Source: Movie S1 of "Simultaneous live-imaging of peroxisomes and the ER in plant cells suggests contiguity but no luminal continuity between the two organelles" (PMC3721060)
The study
The authors film peroxisomes and the endoplasmic reticulum (ER) together in living Arabidopsis thaliana seedlings carrying fluorescent markers for both organelles, to examine how the two relate in space and time.

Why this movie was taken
It is part of the basic description of untreated wild-type cells, and is the source of a figure in which one peroxisome is tracked. The plants are double transgenic. YFP-PTS1 marks the peroxisome matrix; the ER is shown in green, apparently by ss-mGFP5-HDEL, a GFP kept in the ER lumen. Single confocal view, both markers overlaid. The caption gives 26 frames taken 1 s apart, played at 2x speed; the file has 195 frames, about 56 of them distinct, so its exact timing is unsure. No clock or scale bar is seen in the two frames checked. The exact cell type is not stated for this movie, and neither the caption nor a label says which spot is the tracked peroxisome.

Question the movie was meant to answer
How does a peroxisome move over time, and what does the ER next to it do during the same period?

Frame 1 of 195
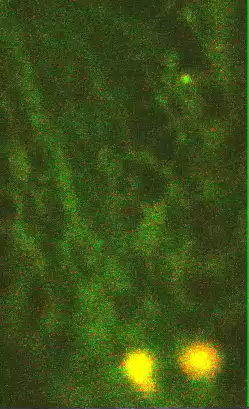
The cortical cytoplasm of a living Arabidopsis cell is on view, a thin layer in which peroxisomes share space with the ER. YFP-PTS1 is imported into the peroxisome matrix, where enzymes carry out reactions such as fatty-acid β-oxidation and hydrogen peroxide breakdown; the GFP, apparently HDEL-retained, fills the ER lumen. In plant cells generally, myosin motors on actin drive most movement of both organelles, and ER tubules extend, slide, fuse and open into cisternae within seconds. The experiment asks whether a moving peroxisome and the ER beside it change course together, which would suggest contact or a shared actin track.

At the start, two large peroxisomes lie side by side, well separated. One is round; the other draws out into a short taper at one end, which could be a young peroxule (a matrix-filled extension), a small peroxisome overlapping it, or blur from movement. The ER is faint but organised: long strands run down one side, while elsewhere dim patches and curved segments suggest a loose mesh around ER-poor gaps. A small bright spot far from the pair is of uncertain identity. The peroxisomes are so bright that any ER pressed against them would be masked, and one frame cannot show motion.

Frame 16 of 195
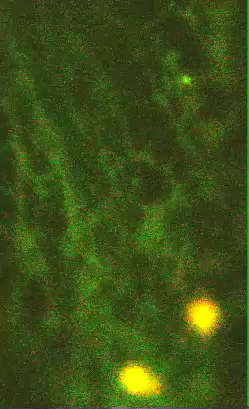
The two peroxisomes are moving independently. The round one travels about one and a half of its own diameters toward the central ER, slowly at first and then about three times as fast, while its neighbour sinks slightly the other way. The small bright spot and the central ER patch stay put, so this is not drift of the whole cell. The speeding up would fit myosin gaining a hold on actin, but no actin is labelled and streaming could also carry it.

The neighbour keeps its taper, which swings sideways as the body shifts. That persistence argues against motion blur, but a peroxule and a small attached peroxisome both remain possible.

The ER remodels on a finer scale: its long strands shift, and faint cross-connections now enclose gaps between them, while the central patch persists. A faint streak lies ahead of the round peroxisome. It carries more matrix marker than ER marker, so it is probably thin peroxisomal material rather than an ER strand, though it is very weak. No ER strand clearly travels with the peroxisome, so coordinated movement is not yet shown.

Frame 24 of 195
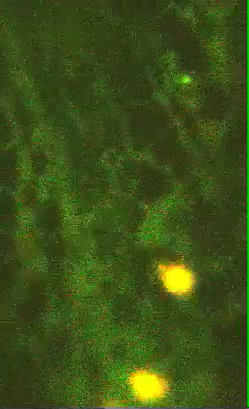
The round peroxisome keeps travelling toward the central ER, covering about one and a half of its own diameters and now sitting just short of the patch. It has reached the place where the faint streak lay ahead of it. Since that streak was mainly matrix marker, it could have been an extension or a tiny peroxisome on the same route, probably an actin track; it does not show that ER lines the path here.

A small point now projects from its forward flank. This could be a short peroxule, a tiny peroxisome alongside, perhaps the former streak, or distortion from movement during the scan; persistence would help decide.

The neighbour slips slowly sideways and away, and its taper is less distinct, which weakens the case for a stable extension. Another matrix-marker signal appears at the edge nearby, probably a third peroxisome entering view.

The long ER strands become more diffuse, by remodelling or leaving focus, while the central patch and the ER-poor gap beside it hold their places. The ER is therefore not being carried along wholesale with the peroxisome.

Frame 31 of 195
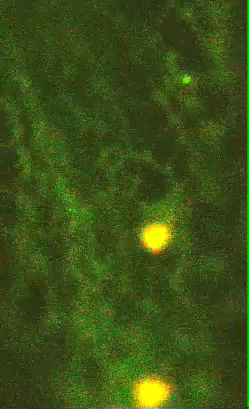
The round peroxisome keeps up its pace, making another step of about one and a half of its own diameters, onto the lower end of the central ER patch. The step is nearly as long as the one before and far longer than its first. The move falls between two successive captured images, so its path and any pause are unseen. A sustained run like this fits myosin-driven transport better than passive wandering, though streaming remains possible.

The patch does not travel ahead of it: its upper part stays in place and now borders the peroxisome's leading side, while the lower part is covered or has remodelled. The peroxisome has therefore reached existing ER, but overlap in one optical view does not prove membrane contact.

The distinct forward point is gone and a small one now sits at the rear, which weakens the case for a stable peroxule; the bright ER ahead could hide a faint one. The neighbour shifts only slightly, and the probable third peroxisome is no longer visible. The long ER strands regain definition along a slanting course, showing that the network also reorganises away from the moving peroxisome.

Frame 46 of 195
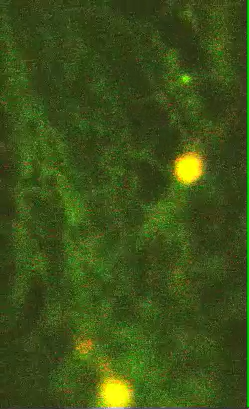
The round peroxisome runs along the central ER patch and out past its far end, covering about two and a half of its own diameters in two similar steps. Its path follows the patch's slant and skirts the ER-poor gap. The patch stays behind as a slanting band leading to the peroxisome's rear, and ER is visible again where the peroxisome had been. Masking therefore probably explains much of the earlier loss there. Sustained, directed travel fits myosin on actin running alongside existing ER; the peroxisome does not visibly tow the patch.

A faint matrix-marker point leads the peroxisome midway and is dimmer, but still in front, at the end. It points the way the body then moves, so a short leading peroxule is possible, though a tiny separate peroxisome is not excluded.

The neighbour dips partly out of view, then returns displaced sideways by about a diameter. A dim matrix-marker body, first seen apart from it, now joins it through a faint beaded signal. This could be a peroxule or small peroxisomes in a row; its separate appearance slightly favours the latter. The long ER strands broaden and blur again.

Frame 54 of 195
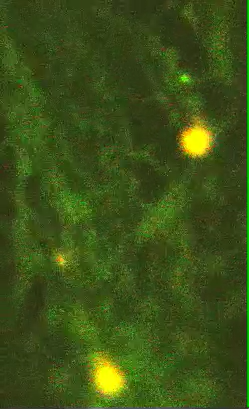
The round peroxisome leaves the central ER patch behind, advancing about one of its own diameters, a shorter advance than in the previous interval. Its path bends from the patch's slant toward the ER strand next to the stationary bright spot, which already lay ahead of it. Only a very faint trace of ER now lies behind it, while the slanting band and the ER-poor gap keep their places. The ER is therefore not being towed; the peroxisome is probably passing from one ER-lined route to another, perhaps along actin, though neither actin nor contact is visible.

The neighbour moves back about half its diameter and regains a short taper toward where the dim matrix-marker body had been. The beaded link is gone, and a small matrix-marker point now lies well beyond it. That point may be the dim body, carried off as a separate small peroxisome, but the taper could equally be a retracted peroxule or that body overlapping the neighbour.

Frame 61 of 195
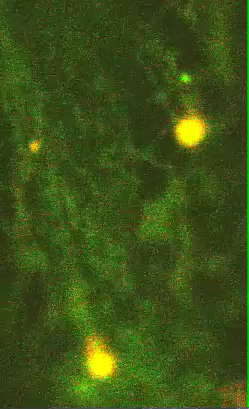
The round peroxisome has nearly stalled beside the ER strand next to the stationary bright spot, shifting only about a third of its diameter. A small peroxisome, if it is the same point seen before, meanwhile covers about three and a half of those diameters in one captured step, ending beside the long ER strands. Such a contrast within one cell suggests that each organelle engages its own track or motor, probably myosin on actin, rather than sharing one uniform stream.

The central ER patch remodels behind the departed peroxisome: its slanting band becomes a broader wedge, perhaps a small cisterna, and a dark gap opens beneath it. ER can therefore change shape here without a large peroxisome against it.

The neighbour moves about half its diameter, and its taper becomes a dimmer, distinct lobe pointing along an ER band. The small peroxisome's departure makes it unlikely to be the lobe, leaving a short peroxule or another overlapping peroxisome. A diffuse signal enters at the edge, unidentified.

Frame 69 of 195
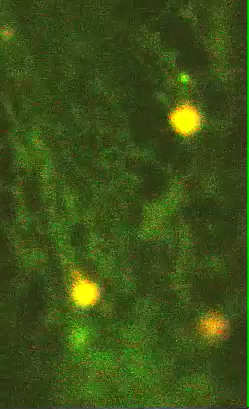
The neighbour peroxisome now makes the long run, covering nearly two and a half of its own diameters, while the round one creeps less than half a diameter toward the stationary bright spot. The neighbour heads the way its lobe pointed, along the ER band that lay ahead. Its smaller lobe still leads and now meets one of the long ER strands, so a short peroxule along an ER-lined track is plausible; a small peroxisome moving with it would look similar.

A compact ER patch now trails the neighbour. A similar patch lay behind it before, so this ER may have followed, the first hint of joint movement, but local remodelling or unmasking could also explain it.

The central ER wedge narrows back to a slanting band, so any cisterna was short-lived. The diffuse edge signal is now a rounded matrix-marker body, probably an out-of-focus peroxisome. The small peroxisome, if the same one, travels another four diameters or so, past the long strands.

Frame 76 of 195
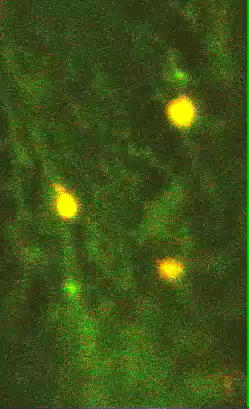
The neighbour peroxisome speeds up along the long ER strands, covering about three of its own diameters. Its lobe still leads and its body is now stretched along the path, as expected if pulling force, probably from myosin on actin, acts near the front. The lobe's persistence through two long runs favours a short peroxule, though a small peroxisome travelling with it remains possible.

The compact ER patch appears to follow, but only about half as far, so the gap widens, and a faint ER strand now spans much of it. This strengthens the hint of joint movement, yet the lag argues against rigid attachment; ER could be extending along the same track, or the patch may have reformed.

The third peroxisome comes into sharper focus and moves about two and a half diameters toward the lower end of the central ER patch, where the round one had earlier arrived, suggesting a reused route. The round one still creeps. The small peroxisome is no longer visible.

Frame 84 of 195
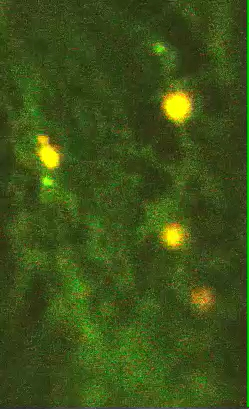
The compact ER patch has probably caught up with the neighbour peroxisome: if it is the same patch, it travels about twice as far, closing the gap to roughly one peroxisome diameter. The peroxisome itself advances just over two diameters, with its lobe still leading but more sharply set off. Lagging and then gaining argues against a rigid link; the two more likely share a track, probably actin, at different speeds, though elastic ER or a newly formed patch could look similar.

The bright spot ahead of the round peroxisome is not a fixed landmark after all. It moves away by about one peroxisome diameter, with a faint curved ER strand trailing back, while the round peroxisome only creeps. That makes it probably a mobile part of the ER.

The third peroxisome reaches the lower end of the central ER patch, supporting a reused route, as the slanting band shortens into a compact patch. A fourth, dimmer matrix-marker body now lies behind it, probably the faint signal earlier near the edge.

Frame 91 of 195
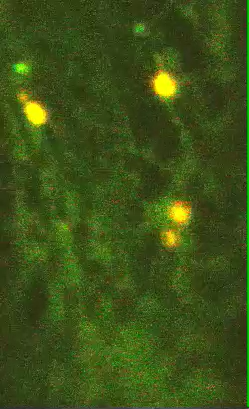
The compact ER patch appears to overtake the neighbour peroxisome. If it is the same patch, it goes from just behind the body to well ahead of the lobe, covering four to five peroxisome diameters while the peroxisome advances about two. Its catching up and passing argues against a fixed tether or elastic drag; both probably use one route, likely actin, with motors running at different speeds. The pass itself is unseen, so a newly formed patch ahead remains possible.

The lobe still leads but is now dimmer and almost separate, so either a peroxule is thinning at its neck or it was always a small peroxisome; the latter gains some support.

The round peroxisome picks up speed, moving nearly one diameter, and the mobile ER spot ahead moves about as far in a similar direction, keeping their spacing. This is a clearer hint of coordination, though not contact.

The third peroxisome advances about a diameter along the central ER patch, and the fourth probably takes its place, again suggesting a reused route.

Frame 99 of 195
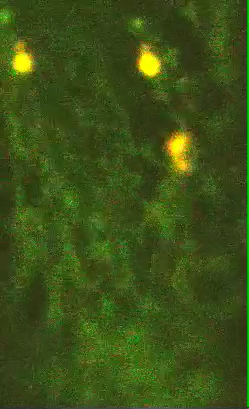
The third and fourth peroxisomes now run as a pair, each covering about three diameters along the faint ER strand that borders the ER-poor gap, close to the round one's earlier route. The central ER patch stays behind, so they too travel past ER without towing it. Matrix-marker signal now bridges them; since they were separate before, two peroxisomes in tandem on one track, probably actin, are likelier than one dividing.

The neighbour peroxisome and the compact ER patch ahead of it both advance just over two diameters with their spacing nearly unchanged. After the earlier lag and apparent pass, this matched run fits a shared track better than a fixed link. The lobe sits closer to the body again, weakening the idea of a thinning neck.

The round peroxisome speeds up to about one diameter, but the mobile ER spot ahead barely moves and the gap shrinks, so their earlier coordination was at best temporary. ER once just ahead now lies at the peroxisome's flank. A faint matrix-marker point leads it, possibly a new peroxule or a small peroxisome.

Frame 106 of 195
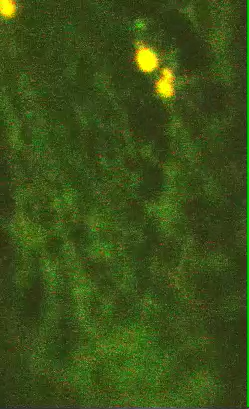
The third and fourth peroxisomes make another fast run, about three diameters in one captured step, and arrive just behind the round peroxisome, which barely moves. They reach its earlier position along a similar course, so a reused route, probably actin, gains support. The central ER patch again stays behind, and a faint ER strand now lines much of the path just travelled; it may have extended there or simply become visible.

The pair now has its smaller part in front, whereas the larger part led before. Two peroxisomes could have swapped order or pivoted, or a change of focus may have altered their apparent sizes. A peroxule sent forward from one body is also possible, so two separate peroxisomes are less certain than the last note implied.

The neighbour runs about two and a half diameters and partly leaves view, ending the comparison with its ER patch. The mobile ER spot scarcely moves, much like the slowed round peroxisome. The round peroxisome keeps its small forward point, slightly favouring a real structure over scan distortion.

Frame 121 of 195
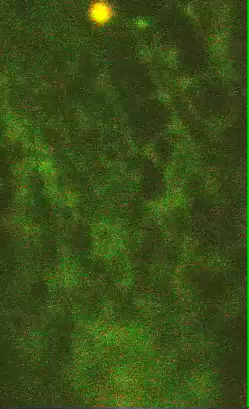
One peroxisome, probably the round one, has run past the mobile ER spot while that spot stays nearly in place. It covers about two and a half diameters, then only about half a diameter more as it slows. The peroxisome veers to one side of the spot and widens the gap, so their brief matched motion does not reflect a lasting tether. An actin track passing beside the ER, with myosin engaging intermittently, fits better.

The third and fourth peroxisomes are gone from view. Midway, the remaining body was elongated, with a second part extending toward the edge, so one may have overlapped it before leaving; the survivor's identity is therefore uncertain. It now looks round, but its leading side meets the limit of the view, so a peroxule there cannot be judged.

Faint ER persists where the peroxisomes had been, whether unmasked or newly formed. The central slanting band and ER-poor gap also hold. The long ER strands rearrange into looped, thicker segments, and between them and the central band a ring-like area gathers into a compact second ER patch. No peroxisome is visible beside either change, so ER remodelling does not need one alongside.

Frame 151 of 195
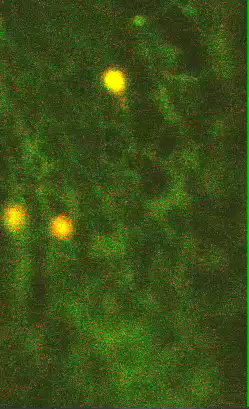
The peroxisome near the mobile ER spot reverses. It stays nearly still at first, then heads back into view, covering about one and a half and then almost two of its own diameters. The ER spot barely moves, so it neither holds the peroxisome nor follows it. A faint matrix-marker point now leads, perhaps a short peroxule or a small peroxisome.

Two more peroxisomes travel roughly the opposite way, one covering about three diameters per captured step. Opposing traffic argues against one uniform stream and fits myosin on actin cables of different polarity, though the reversal could also reflect a switch of track. The faster one starts as a diffuse signal and sharpens, so it probably rises into focus; whether either was seen before is unknown.

Before they arrive, the looped ER ahead reforms as a slanting strand, then thinner lengthwise strands. An ER strand lies behind one arrival, but similar ER preceded it, so towing is not shown. The central patch persists.

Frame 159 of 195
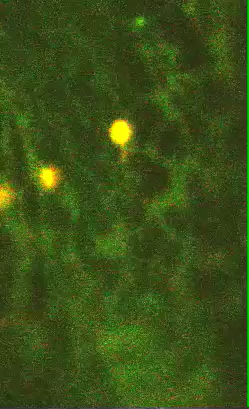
The peroxisome returning from the mobile ER spot keeps running inward, covering just over two of its own diameters, while that spot and the ER strands beside its path hold their places. The faint matrix-marker point still leads and now forms a narrow extension nearly a diameter long, aligned with travel. Its persistence at the front favours a short peroxule, perhaps drawn out by myosin on actin, although a small peroxisome moving ahead could look similar.

The other two peroxisomes continue the opposite way, one by over two diameters and the other by about one as it begins to leave view. This sustained opposing traffic further weakens uniform streaming as the explanation. The faster one reaches ER that already lay ahead, and a slanting strand now extends beyond it. The ER patch at the strand's leading end also lies about a diameter farther on, so joint movement is possible, but local remodelling fits equally well. The central ER patch and ER-poor gap persist.

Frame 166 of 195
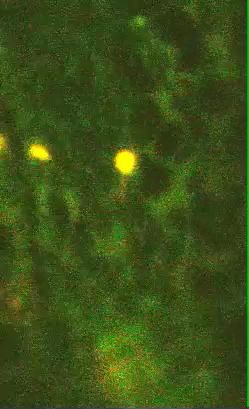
The returning peroxisome keeps running inward, but more slowly, covering about one and a third of its own diameters. Its faint matrix-marker extension keeps the same leading position and lengthens slightly as its tip advances a little farther than the body. This strengthens the case for a peroxule drawn out ahead, probably by myosin on actin, though its dim, diffuse far end could still be a small out-of-focus peroxisome. The slanting central ER band and the ER-poor gap now beside the peroxisome stay put, so it passes existing ER without visibly moving it.

The opposing pair continues outward, if identities hold, and the nearer one becomes elongated with a short taper at one end. The ER patch formerly ahead of it is no longer distinct, which weakens the hint of joint movement; two short lengthwise ER strands instead lie behind, one along its recent path. They may be remodelled or newly exposed ER.

A broad, diffuse signal mixed with the matrix marker strengthens deeper along the cell, possibly an out-of-focus peroxisome approaching.

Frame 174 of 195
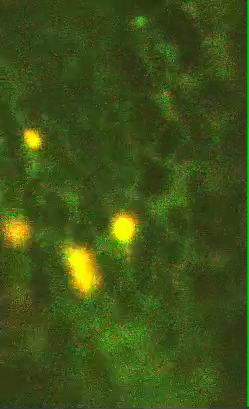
The returning peroxisome speeds up again, covering about two and a half of its own diameters inward onto the second, compact ER patch that already lay ahead. Its leading extension is somewhat shorter but still distinct and still points along its travel. Surviving so fast a run in the same position favours a short peroxule, although a small peroxisome moving ahead is not excluded. ER now borders the body's flank, while the central slanting band, ER-poor gap and mobile ER spot stay put; it has again moved onto existing ER without dragging the network.

A bright, elongated matrix-marker body appears nearby as the deeper diffuse signal loses its matrix component, so that peroxisome probably rose into focus and moved outward. Its rim is rich in matrix marker, which favours peroxisomal material over an ER body (a spindle-shaped ER store). It could be one stretched peroxisome or two overlapping. Another diffuse peroxisome is now evident at the edge, probably a dim signal that lay farther inward a moment ago, adding to the outward traffic.

The nearer outgoing peroxisome advances less than a diameter and rounds up, so its taper was transient. The ER strand just behind it also sits farther along, a tentative hint of joint movement, though remodelling is equally possible.

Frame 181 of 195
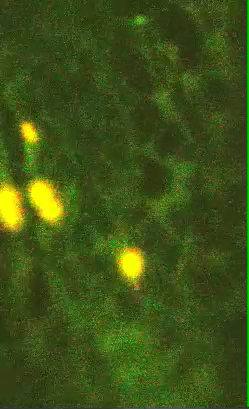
Two-way traffic continues in one captured step. If identities hold, the elongated peroxisome runs outward about three diameters of the round one, while the returning peroxisome travels inward about one and a third. The elongated body keeps its length and slant along its path, so its shape is not just a momentary stretch. Two peroxisomes in tandem or one dividing are both possible. It arrives beside a small ER patch that already lay there, again suggesting a route lined by ER, probably along actin.

The returning peroxisome slides off the ER that bordered its flank, and that ER now touches its rear, so any contact did not tow the patch. A matrix-marker point still leads, shorter than the earlier extension.

A sharp, elongated peroxisome, about three times the area of the diffuse one, now lies at the edge. The diffuse one may have risen into focus, or a larger peroxisome may have moved in over it. The small outgoing one barely moves but narrows, and the ER strand behind it stays close, now reaching toward the newly arrived peroxisome. The central slanting band, ER-poor gap and mobile ER spot hold their places.

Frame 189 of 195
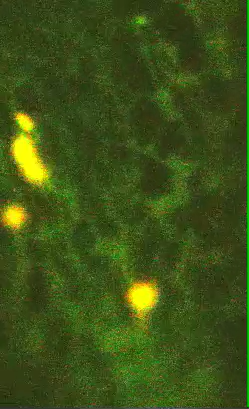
The elongated peroxisome probably closes on the small outgoing one, covering a little over one and a half of the round peroxisome's diameters while the small one shifts less than half. The two now almost touch, probably queued on one route, since they arrived separately; this is not evidence of division. The elongated body is longer and slightly curved, as if stretched or as two peroxisomes in tandem.

The ER patch it sat beside stays near its former place and now appears as a slanting strand reaching its rear. That strand could be existing ER unmasked or ER newly drawn out, so contact remains unproven. The ER strand once between the two is masked or gone. At the edge, a smaller round peroxisome replaces the large elongated one, which has pivoted, changed focus or left.

The returning peroxisome continues inward by about one and a quarter diameters. The compact ER patch it crossed stays nearly in place, but a narrow ER strand now runs from that patch to its rear. A fainter strand had lain there before any peroxisome arrived, so this may be old ER brightening or ER drawn out behind it; joint behaviour is plausible, not proven. The leading matrix-marker extension is longer again, favouring a peroxule that lengthens and shortens, though focus could contribute. The central ER band, ER-poor gap and mobile ER spot stay put.

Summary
In the cortical cytoplasm, peroxisomes move through an ER network that keeps some landmarks while remodelling elsewhere. The file holds 26 distinct images, so with the stated 1 s spacing it spans about 25 s. From 0 to 7 s (frames 1–54), the round peroxisome starts slowly, settles into even runs of about one and a half diameters per second, reaches the central ER patch, runs along it and leaves it behind. By 8 s (frame 61) it nearly stalls beside other ER. The neighbour then runs along the long ER strands from about 9 to 14 s, while a compact ER patch apparently lags, catches up and passes it. Two more peroxisomes travel close to the round one's earlier route. By 16 s one peroxisome, probably the round one, has passed the mobile ER spot, and a second ER patch has formed with no peroxisome beside it. By 20 s (frame 151) the peroxisome has reversed, and it runs inward to about 25 s while others move outward. Starts, stalls and opposing runs fit myosin on actin better than uniform streaming; in other work, disrupting actin stops peroxisome movement and leaves the ER relatively static (PMC4033215). Neither myosin nor actin is labelled here. The central ER patch changes shape, but the ER-poor gap beside it persists.

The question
The movie answers this partly. Peroxisome movement is clear: pauses, fast runs, turns and a probable reversal (frames 16–61 and 121–189). The ER beside the path often lies there already and stays after the peroxisome leaves (frames 31–54 and 159–181), so peroxisomes do not visibly drag the network. Some ER may move along with them. A compact patch accompanied the neighbour with changing spacing (frames 69–99), the mobile ER spot briefly matched the round peroxisome (frame 91), and at the end an ER strand joins the second patch to the returning peroxisome's rear, where a fainter strand had lain before (frame 189). These favour temporary association or a shared track over a rigid tether. Weak ER signal, masking by bright peroxisomes, coarse timing, uncertain identities and the unmarked tracked peroxisome leave membrane contact unresolved.

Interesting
1. Faint matrix-marker extensions mostly lead the moving peroxisomes. The returning one keeps one in front while it lengthens, shortens and lengthens again (frames 151–189); the neighbour's lobe leads its whole run (frames 61–99). Each could be a peroxule pulled out by a motor near the front; peroxules are known to extend and retract in plant cells, especially under mild oxidative stress (PMC4740372). Confidence is moderate, since focus or a small peroxisome could mimic it. Fast volumetric imaging with a peroxisomal membrane marker, with and without myosin inhibition, would test this.

2. Each repeatedly used route seems to run one way. Three peroxisomes pass outward along the round one's path (frames 16–106), and several more, with the compact ER patch, pass outward close to the neighbour's path (frames 46–189), while the returning peroxisome comes inward on a separate line between them (frames 144–189). Durable actin cables, each with its own polarity, could explain this. Confidence is fairly high for opposing traffic and route reuse, moderate for one-way routes over only 25 s, and low for the mechanism. Tracking with labelled actin, followed by latrunculin treatment, would test it.

3. The ER-poor gap and its bordering ER persist while nearby strands rearrange, a new patch forms and compact ER spots move (frames 1–189). The border may be anchored, perhaps at ER–plasma membrane contacts, whereas mobile spots may ride motors; in other plant cells the ER remodels around fixed nodes (PMC7094074). Confidence is high for persistence and low for anchoring. Contact-site markers, mutants lacking tethers and longer ER persistence maps would test it.

